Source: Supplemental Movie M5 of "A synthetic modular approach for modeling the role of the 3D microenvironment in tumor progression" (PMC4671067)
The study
The authors culture WM239A human metastatic melanoma cells on or inside synthetic poly(ethylene glycol) (PEG) hydrogels, alone or with human dermal fibroblasts not in direct contact, and examine growth, migration and invasion. The gels carry an adhesive peptide (CRGDS) and crosslinks that matrix metalloproteinases can cut.

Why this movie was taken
It is the monoculture condition, with no fibroblasts, to compare with a matching coculture movie. WM239A cells were encapsulated as single cells in a 3D gel (for single-cell migration studies, 300,000 cells per mL in 6 mM/6 mM ene/thiol solution). One greyscale panel shows bright cells on a dark background. The paper describes WM239A cells transfected with MCAM:GFP, probably the signal here, but does not say so for this movie. 61 frames; the printed clock runs from 00:00 to 30:00, most likely hours:minutes (about 30 min per frame), although no unit is printed. The white scale bar's length is not given. Supplementary movies were drift corrected and contrast enhanced.

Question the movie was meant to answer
What shapes do single melanoma cells take in the gel without fibroblasts, and how much and in what manner do they move, if at all?

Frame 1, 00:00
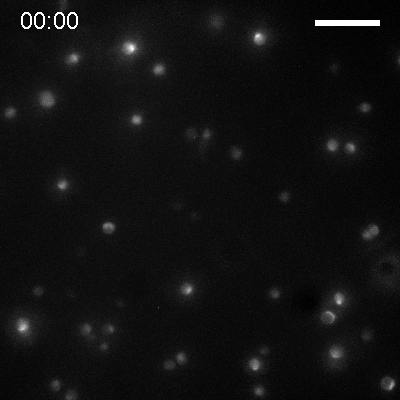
These WM239A melanoma cells are each enclosed in a PEG mesh whose pores, in gels of this type, are far smaller than a cell (tens of nanometres in a related PEG gel [PMC3857815]). To spread or travel, a cell would normally have to grip the CRGDS peptide through integrins, pull with actomyosin, and cut the peptide crosslinks with its own matrix metalloproteinases. Squeezing or blebbing forward with little adhesion is the rounded alternative, but it still needs space. With no fibroblasts to supply proteases, growth factors or matrix, the movie tests what the melanoma cells can do alone.

At the start nearly every cell is round, as expected of cells that were suspended and then locked in place by the gel before they could remodel it. The clear exception is a faint central cell, which already has a bright rounded head and a tapering tail reaching about two cell diameters from it. Most cells sit singly; a few touch in pairs, which could be recent divisions or cells trapped together. Sharp and hazy cells occur side by side because they lie at different depths, so a faint cell is not necessarily a weak expresser. Several focused cells carry signal along their edge, some as a one-sided crescent, which fits a membrane protein such as MCAM:GFP, probably the label here. That asymmetry might reflect early polarity, but a single frame cannot show whether it guides movement.

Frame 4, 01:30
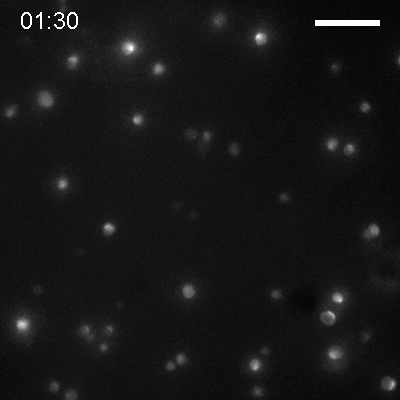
Over these 90 minutes the melanoma cells stay rounded and essentially in place, active at the surface but not yet migrating. Most shift by only a fraction of their own diameter. Neighbours shift in different directions, so leftover drift is unlikely to account for all of it; cortical actomyosin probably makes the cells jostle or roll within their tight pockets. No cell extends a clear new protrusion, and the faint central cell keeps its tail without following it, so any integrin grip or crosslink cutting has not yet opened a visible path.

The label, probably MCAM:GFP, is rearranging in some cells. One lower-central cell loses its bright one-sided patch and looks more even by 01:00, while another, further up and to its left, keeps and sharpens its cap. Membrane redistribution, cell rotation or a small change in depth could each explain this. Two lower-right cells keep a crescent on the same side throughout yet barely move, so this asymmetry alone is not evidence of a migrating front.

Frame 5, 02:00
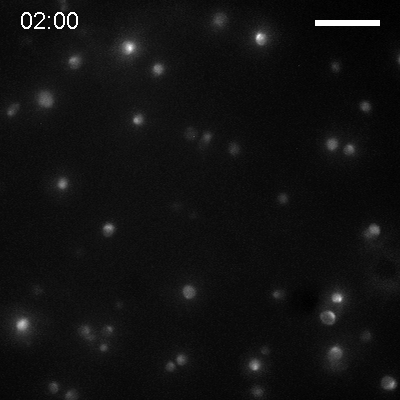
The melanoma cells remain confined and mostly round, and over this half hour they change shape and surface pattern more than position. The cell left of the close lower-right pair now has a brighter side and a faint rounded bulge toward that pair. Near the left edge, an already oblong cell looks longer. These could be blebs or small bulges driven by cortical contraction, but tilting or a second cell at another depth would look similar, and neither cell has clearly travelled.

Below the pair, another cell changes from a bright patch to a dimmer body with a clearer rim. Rotation or a small depth shift is more likely than loss of label in 30 minutes. The lower cell of the pair keeps its crescent on the same side without advancing, again separating label asymmetry from migration.

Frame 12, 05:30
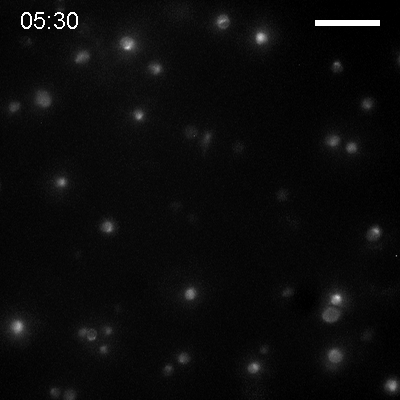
The melanoma cells are still largely confined, but one now travels while a few others creep. The dim cell left of the close lower-right pair, which bulged toward the pair by 02:00, moves about one diameter in that direction, elongated with its brighter part behind. A leading bulge followed by steady advance of the body fits active migration. In similar PEG gels even rounded tumour cells need proteases to move [PMC3857815], so this cell may be cutting its way, though no protease is reported here. One upper-left cell shifts by over half its diameter toward upper right and becomes oblong, while the large cell below it barely moves. The touching pair at lower centre separates by about half a diameter.

Elongation does not commit a cell to migrate. The left-edge oblong cell shortens back toward round, favouring reversible deformation or tilting. The faint central cell keeps the tail it had from the start, its body broadening along it without clear advance. At the right edge, one member of a touching pair fades from view, leaving a single outline, so that partner may lie behind or out of focus.

The two long-lasting lower-right crescents have now gone. The lower cell of the close pair becomes broader and evenly labelled as it presses toward its partner, so its crescent marked no lasting front; rotation or flattening could explain the change.

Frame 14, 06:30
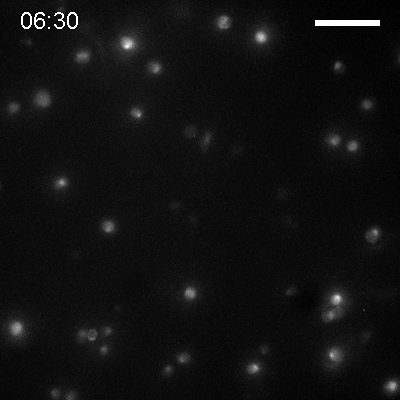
The lower cell of the close lower-right pair is probably dividing. At 05:30 it was broad, round and evenly labelled, as a cell rounded up for mitosis would be; by 06:00 one side is brighter, and by 06:30 two lobes lie side by side with a cleft between them. An actomyosin ring pinching the cell in two would fit this speed, and would mean the gel yields enough for division without clearing a path. A deep bleb or a second cell coming into focus remains possible. This revises my earlier reading of its broadening as flattening or rotation: it was more likely preparation for mitosis.

Elsewhere most cells stay confined, though the dim cell to the left of this pair keeps creeping toward it. The faint central cell keeps its narrow, tailed shape without advancing, so elongation can persist without travel. One upper-left cell becomes oblong and shifts slightly up and left, its bright spot on the opposite side. If that is movement, the label concentrates at the rear, but the step is too small to establish migration.

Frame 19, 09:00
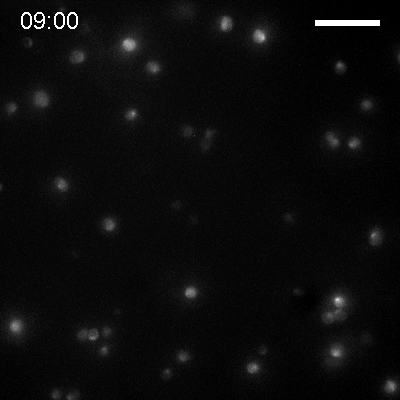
The division reading of the lower-right cell holds up: its two lobes persist for two and a half hours and end as two rounded bodies of similar size, still touching. A bleb would usually retract within minutes. The daughters stay beside each other, so the gel has yielded to division without letting them disperse. The dim cell to their left, meanwhile, advances about another 0.6 diameter toward them, the most persistent travel so far.

The left cell of the upper-right pair gradually lengthens and is bilobed by 09:00. It may also be dividing, though deformation or overlap with another cell is possible. The faint central cell turns its tailed shape into a broad lower body joined to a smaller upper part. It showed no clear rounding first, so squeezing through a tight spot, or two overlapping cells, is at least as likely as division.

Elsewhere, two oblong left-side cells round up again by about 08:00, confirming reversible deformation. The upper-left cell with the bright spot creeps steadily left by under half a diameter. Its spot swings from lower right to upper right but stays on the trailing half, which fits weak, rounded motility with a rolling cell or mobile cortical label more than mesenchymal invasion.

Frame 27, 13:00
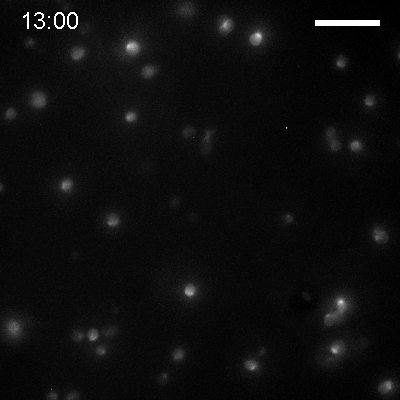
The melanoma cells still mostly stay rounded and confined, but divisions and slow local shifts are now changing the spacing between neighbours. The left cell of the upper-right pair resolves into two similar lobes that move apart, favouring division over a bleb. Both lobes dim, perhaps because they leave focus.

The dim cell to the left of the lower-right trio advances about another three-quarters of a diameter in the same direction, so its travel now looks sustained. Most other cells shift by about half a diameter or less in four hours, in differing directions. The lower-centre pair drifts further apart, and in the lower-left touching pair the left cell moves away while its partner hardly moves. Weak actomyosin-driven motility in a locally loosening gel could do this. The upper-left cell's bright spot sweeps over the top to the left side while the body stays almost in place, so it is no fixed rear.

The faint central cell loses its narrow waist and becomes a continuous, elongated body with a small fork at its upper end. That weakens the division and overlap readings and points to spreading with early protrusions, though it advances little. In the lower-right trio, the upper cell and the daughters now merge into one curved outline. They may be pressing together or overlapping in depth; fusion is not shown.

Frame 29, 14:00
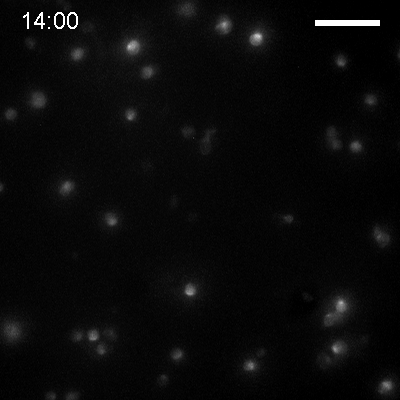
The melanoma cells are still deforming more than travelling, and most stay within a fraction of a diameter of where they were. The oblong cell in the upper-left group rounds up, while the bright cell at mid-left lengthens and edges downward. Opposite changes in the same hour suggest that each cell's own cortical tension sets its shape, rather than a uniform change in the gel, though tilting could contribute.

The cell near the right edge goes from broad and rounded to longer and lobed by 14:00. Division is possible, but an irregular squeeze or a bleb would look similar until the lobes persist. This outline began the movie as a touching pair, so the partner that faded from view could also be reappearing. The small cell to its left shows a faint, thin extension on its left side at 14:00, perhaps an early protrusion. The faint central cell keeps its forked top and regains a narrow neck above a rounded lower body, without clear advance: it is remodelling its shape, not yet invading.

Below the lower-right trio, the bright cell shifts up and right by a fraction of its diameter, and a dim neighbour becomes more distinct, probably by separation or better focus.

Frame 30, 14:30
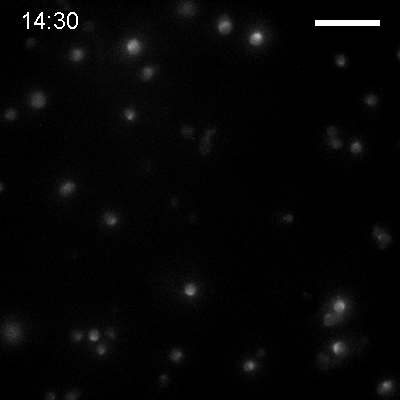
The melanoma cells stay confined over this half hour, reshaping within their pockets without any clear advance. The cell near the right edge keeps its lobes and the notch between them is clearer, with a bright spot at the junction. That makes a brief bleb less likely and fits a cleavage furrow or two membranes in contact, but an irregular squeeze remains possible. The two lobes of the upper-right pair's left member are now more distinct, and the lower one is broader, consistent with daughters reshaping separately after division.

In the lower-right trio, the upper cell rounds up and its bright patch evens out, leaving a faint knob on top. This could be a small bleb driven by cortical contraction, or rotation. The bright cell below sharpens its left-sided crescent with hardly any displacement, so label asymmetry again does not mark a moving front. The small cell left of the right-edge cell now has a short knob on its left side but does not advance, so any protrusion there has not produced traction.

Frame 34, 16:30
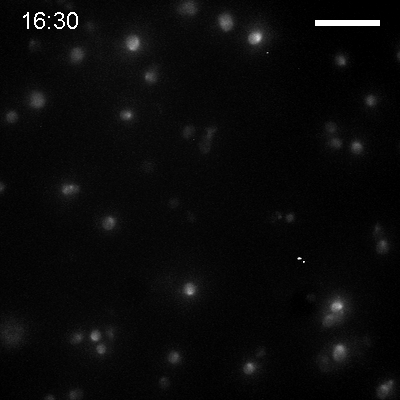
The WM239A cells' clearest activity is still splitting and reshaping rather than travelling. In the cell near the right edge, the two lobes draw apart over two hours: the lower rounds up and shifts slightly downward, while the upper stays small, dim and tapered, joined at most by a faint link. Persistence rules out a brief bleb. Division is plausible, but the unequal pieces also fit a cell squeezing forward and leaving a tail, or two overlapping cells. The upper-right daughters also separate further, so the gel lets some siblings part a little. The dim cell left of the lower-right trio still edges toward it, but more slowly.

The small cell left of the right-edge cell rounds up while its left-sided knob becomes a separate spot. That could be a thin process with a bright tip, or a shed fragment; the body barely moves, so it is not pulling the cell along.

The bright cell below the trio shows its label patch sweeping from left to top as it enlarges and shifts down by about a third of a diameter. Rolling or label moving around the cortex fits the sweep; mitotic rounding or a depth change could add the swelling. The large bright lower-left cell blurs to a haze while its neighbours stay sharp, so it is probably leaving the focal plane. The mid-left cell becomes two-lobed, a possible division that needs persistence to confirm.

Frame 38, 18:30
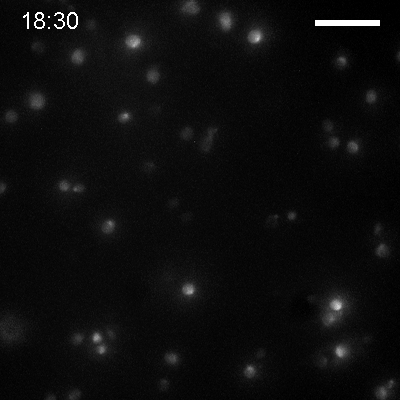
The mid-left melanoma cell is most likely completing a division. Its two lobes stay joined until about 17:30, then come apart as two small rounded bodies with a dark gap between them by 18:30. Persistence followed by separation fits cytokinesis better than a bleb, and the gel evidently yields enough for these probable daughters to part by roughly one daughter's width. The pieces near the right edge also draw slightly further apart as the lower one edges down, while a small body separates from a larger one in the lower-right corner; unequal sizes leave division, pinched-off blebs and overlap all possible there.

The bright cell below the trio shrinks back to a compact, round outline without splitting, which weakens my mitosis suggestion and favours reversible deformation or a depth change. The dim cell that travelled toward the trio has nearly stopped beside it, so its migration was sustained but not indefinite. The spot beside the small cell left of the right-edge cell now sits on the edge of a dim, rounded body, so it probably belongs to a second cell rather than a process tip. Most other cells stay round and barely move.

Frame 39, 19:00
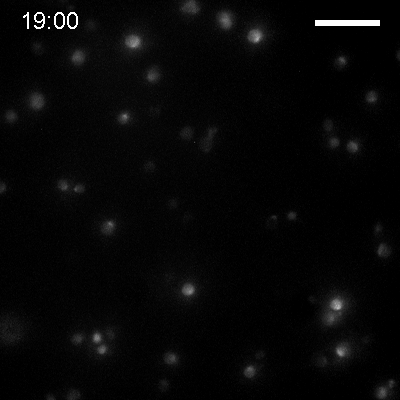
The melanoma cells keep flexing within their pockets over this half hour, with no visible invasion. The bright cell below the lower-right trio keeps its compact outline but changes label pattern: its brightest patch settles at the lower left, with a dimmer part more evident to the right. Its centre shifts only slightly. A moving patch without swelling or a cleft fits slow rolling or label shifting around the cortex better than a division attempt, though movement in depth could look similar. The oblong upper-left cell with the bright spot also becomes rounder, so its elongation was again temporary.

The probable mid-left daughters stay separate, and their gap widens very slightly, which supports completed division but not sustained dispersal. The lower body near the right edge edges right by a small fraction of its diameter, and signal along its left margin stands out more. The spot near the small cell to its left now caps the dim rounded body, strengthening the reading of a second cell with uneven label.

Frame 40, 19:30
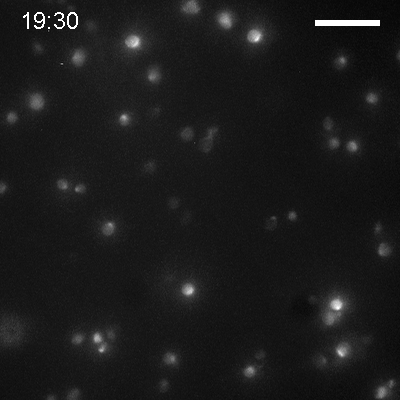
The melanoma cells remain confined over this half hour, adjusting shape within their pockets rather than advancing. Nearly every cell looks brighter, but so does the empty gel between them, so this is an exposure or illumination change and not a rise in the label's expression.

The probable mid-left daughters part by another small step, in line with their slow separation since 18:30. This could be weak motility or the gel relaxing after division. The faint central cell keeps its forked top, narrow neck and rounded lower body in the same place: hours of holding an irregular shape have still not become travel.

In the lower-left cluster, the lowest cell now has a compact bright patch at its lower end and a dimmer part reaching toward its upper neighbour, possibly a small bulge or a rotation. The bright cell below the lower-right trio keeps its lower-left crescent without moving that way, so again the asymmetry marks no advancing front.

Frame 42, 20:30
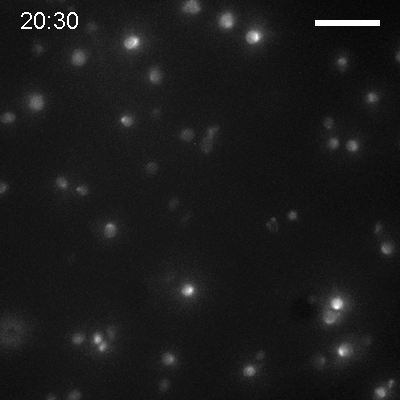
The probable mid-left daughters take a larger step apart over this hour, with the gap between them clearly wider by 20:30. The left one edges up and left and the right one down and right, with a small bright point on the side facing its sibling. Opposite paths argue against drift and favour weak motility or continued gel relaxation after division; the bright point could be a retracting rear or a remnant of the division site.

The small left-edge cell stretches sideways and shifts left by about a third of its diameter, mostly in the second half hour. It could be squeezing forward, but its earlier elongations reversed. The upper-left cell with the bright spot now edges right as the spot swings to its left, trailing side. The spot has travelled around the cell by about one and two-thirds turns since 05:30, so a rolling cell or circulating cortical label explains it better than a fixed contractile rear. The right-edge lower body also moves right with signal behind it.

In the lower-left cluster, the lowest cell becomes rounder and more even, so its bulge did not last, and it presses up against its upper neighbour. Most other cells stay confined.

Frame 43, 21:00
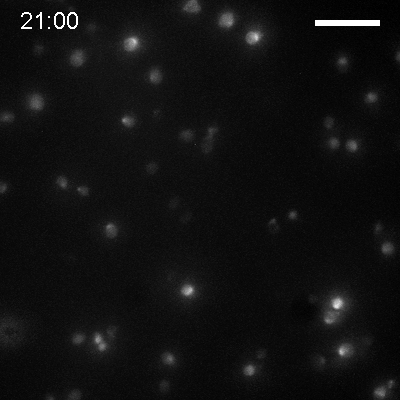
The upper-left melanoma cell with the bright spot takes another small step right and lengthens, its spot still on the left, trailing side. The move is only about a tenth of a diameter, and a spot that has already circled the cell is more likely passing through this position than marking a stable rear. The left-edge cell also edges further left and stays stretched, so this elongation has not yet reversed as its earlier ones did. Slow squeezing would fit, though gel relaxation could contribute.

The probable mid-left daughters part by another small step, so their separation continues, a little more slowly than over the previous hour. The right one keeps its bright point facing its sibling. In the lower-left cluster, by contrast, two cells that began apart now touch, so slow local movement can bring cells together as well as separate them. The right-edge lower body barely moves and its left margin evens out, weakening my suggestion of a label-marked rear there.

Cells and empty gel dim together, so illumination has changed back rather than label expression. Most cells remain rounded and confined.

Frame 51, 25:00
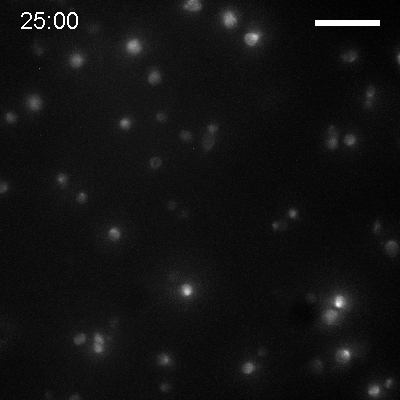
Two melanoma cells above the upper-right group are changing shape markedly, with no sign yet of invasion. The lower one lengthens by about 23:00 and is two-lobed by 24:30. Division is plausible, but squeezing could look similar until the lobes persist or part. The upper one broadens sideways and shifts slightly toward its longer end.

The upper-right probable daughters draw back together and now touch. Their separation was therefore reversible, which fits weak motility or gel recoil better than directed dispersal. The mid-left siblings instead part by another half diameter or so, mostly before 23:30, then level off. The lower-right daughters now share one rounded outline. In the lower-left cluster, the two cells that met stay pressed together and come to lie one above the other.

The bright cell below the lower-right trio shows its label patch sweeping from left, over the top, to upper right between 22:30 and 24:30, while the body moves down by about a third of its diameter. Gradual sweeping fits a cell rolling in its pocket, or membrane protein shifting around the cortex. The upper-left spotted cell does something similar: its spot sweeps back over the top to the right as the cell slips leftward, reversing its earlier sense of turning.

The left-edge cell rounds up and its elongation reverses.

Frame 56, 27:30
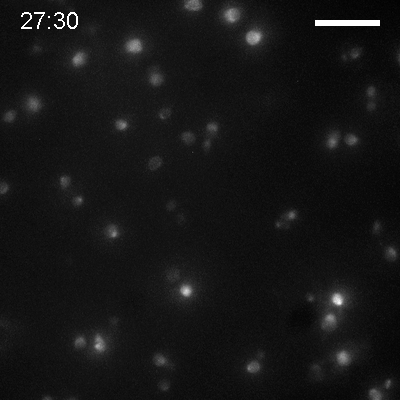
The lower of the two melanoma cells above the upper-right group has most likely divided: its two lobes persist, then part into two rounded bodies with a dark gap by 27:30. The upper one narrows from about 25:30 into a larger body and a small spot. Those unequal parts fit a trailing tail, a pinched-off bleb or overlap as well as division.

The faint central cell's lower body shrinks while its upper part becomes rounder and more distinct, a thin link remaining between them. It may be squeezing its contents upward through a narrow gap, though focus change or division remains possible, and the upper end hardly advances. The dim rounded body beside the small cell left of the right-edge cell stretches back toward it until they touch, its bright cap at the far end.

The upper two bodies of the lower-right trio draw apart, mainly after 26:00, so their merged outline was contact or overlap, not fusion. The mid-left siblings drift back slightly toward each other, another reversible separation. The bright cell below the trio loses its upper-right crescent without following it. Activity therefore remains division and local reshaping, without sustained invasion.

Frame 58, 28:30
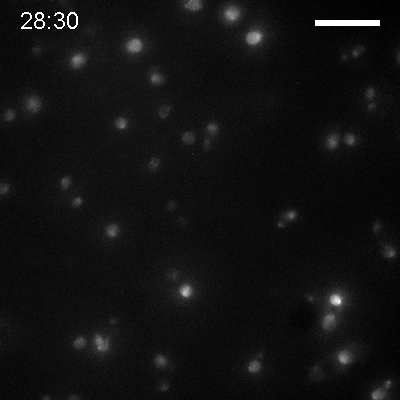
The melanoma cells are still reshaping locally, and no cell travels through the gel. In the lower-left cluster, the stacked pair changes most: its outline becomes forked, with a distinct new lobe on its upper right. These are two cells that began apart and have been in contact since about 21:00, so the lobes need no division to explain them. The lower cell bulging or sliding around its partner could make the fork; a third cell overlapping in depth is also possible.

Other cells move in opposite senses. The right-edge lower body edges back up and left, toward its smaller companion, as its brightest patch swings to the lower right. In the lower-right corner, the larger body shifts toward the small one. Such returns fit weak jostling or gel recoil, not directed escape. Above the upper-right group, the probable daughters stay separate, supporting division, while the larger upper body draws slightly further from its small spot.

The faint central cell keeps its two linked parts without advancing, so its suspected squeeze has not progressed.

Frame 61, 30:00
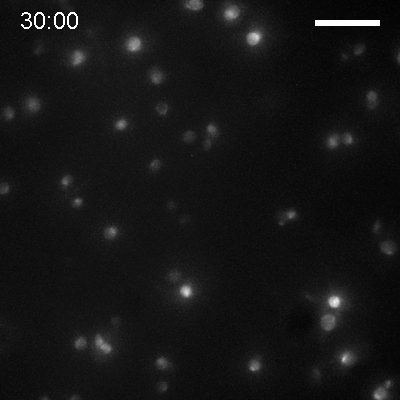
The melanoma cells end the movie mostly as they began, rounded and confined, with local reshaping in this last stretch. Above the upper-right group, the probable daughters draw back together and meet in one joined outline. This reversible separation weakens my claim of completed division: still-linked lobes of one cell, or overlap in depth, are possible again.

In the lower-left cluster, the two touching cells lose their forked outline and show again as two compact bodies lying obliquely. They started as separate neighbours, so this is contact and mutual shifting, not cytokinesis. In the lower-right trio, the lowest cell rounds up from oblong and shows a clear rim, while the bright cell below regains a left-sided patch without moving toward it. The dim cell that travelled to the trio becomes slender and slips back slightly.

The right-edge lower body edges further up toward its companion. Over 30 hours, cells alone deform, probably divide and jostle, and at least one migrates about three diameters; without the coculture movie, this cannot show whether missing fibroblasts limit their migration.

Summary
WM239A melanoma cells held singly in an MMP-cuttable, adhesive PEG gel would normally need integrin grip, actomyosin force and crosslink cutting to travel. At 00:00 almost all are round; one faint central cell already has a tail. Through 05:30 they jostle and deform, and some elongations reverse. From 06:30 several become two-lobed. The mid-left cell gives the strongest case for division: two lobes at 16:30, separate bodies by 18:30, about two diameters apart centre to centre by 23:30, still two at 30:00.

Other divisions look less secure. The upper-right cell's lobes are clearly apart at 16:30–21:00, but one body remains in their place at 30:00. The lower-right daughters are distinct at 09:00, yet only one large round body lies below the upper cell at 30:00. Overlap in depth, partial division or fusion could explain either case. Two lower-left cells that start apart come together by 21:00 and stay in contact.

One cell does travel: a dim one moves about three diameters toward the lower-right group from 02:00 to about 17:00, then stalls. Most others remain rounded. Label patches circle some cells and rarely predict movement.

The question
Partly answered. Most cells are round or briefly oblong or two-lobed; the faint central cell keeps a tailed or forked shape for most of the movie, and sustained spindle shapes are rare. Movement is mostly slow, irregular and often reversible, but small steps add up: several cells finish one to almost two diameters from their start. The lower-centre pair parts from about one diameter to over two by 13:00.

The dim traveller can be followed at every half hour. It begins with a bulge toward the lower-right group and then averages about a fifth of a diameter per hour, rounded to slightly oblong. Rounded movement fits this better than mesenchymal invasion, but it need not be protease-free: in a similar PEG gel, rounded HT-1080 cells still need proteases [PMC3857815]. A single plane misses movement in depth, mechanism is untested, and any fibroblast effect needs the matched coculture movie. Supplemental Movie M4, beside a fibroblast region, does show clear spindle shapes by 18 hours, but it is not a matched control.

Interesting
1. A rare mover. The dim cell could belong to a protease-active or more motile minority. I am fairly confident of its path, much less of its mechanism or why it stalls. Track nuclei in 3D at shorter intervals, with and without an MMP inhibitor or uncuttable crosslinks.

2. A circulating label patch. In one upper-left cell the bright spot goes round the edge about one and two-thirds times from 05:30 to 20:30, then turns back, while the cell creeps about one diameter; the bright cell below the lower-right group shows partial sweeps. Whole-cell rolling and label flowing around the cortex are both possible. Confidence in the sweep is moderate to high, in its cause low. Follow nucleus and membrane together, with embedded beads and a myosin inhibitor.

3. Movement in depth. The large bright lower-left cell becomes a broad haze by 16:30 and is almost gone by 30:00 while its neighbours stay sharp, and new ring-like cells sharpen near the upper middle. Cells may move vertically, or the gel may deform locally; death or label loss could also explain fading. Confidence in a depth change is moderate. Use confocal stacks, beads and a viability dye.

4. Separated lobes that rejoin. Two bodies become one at two sites, suggesting confined siblings recoil, stack or fail to complete cytokinesis. Confidence in the cause is low. Image histone and membrane reporters in 3D, counting nuclei, in softer and stiffer gels.

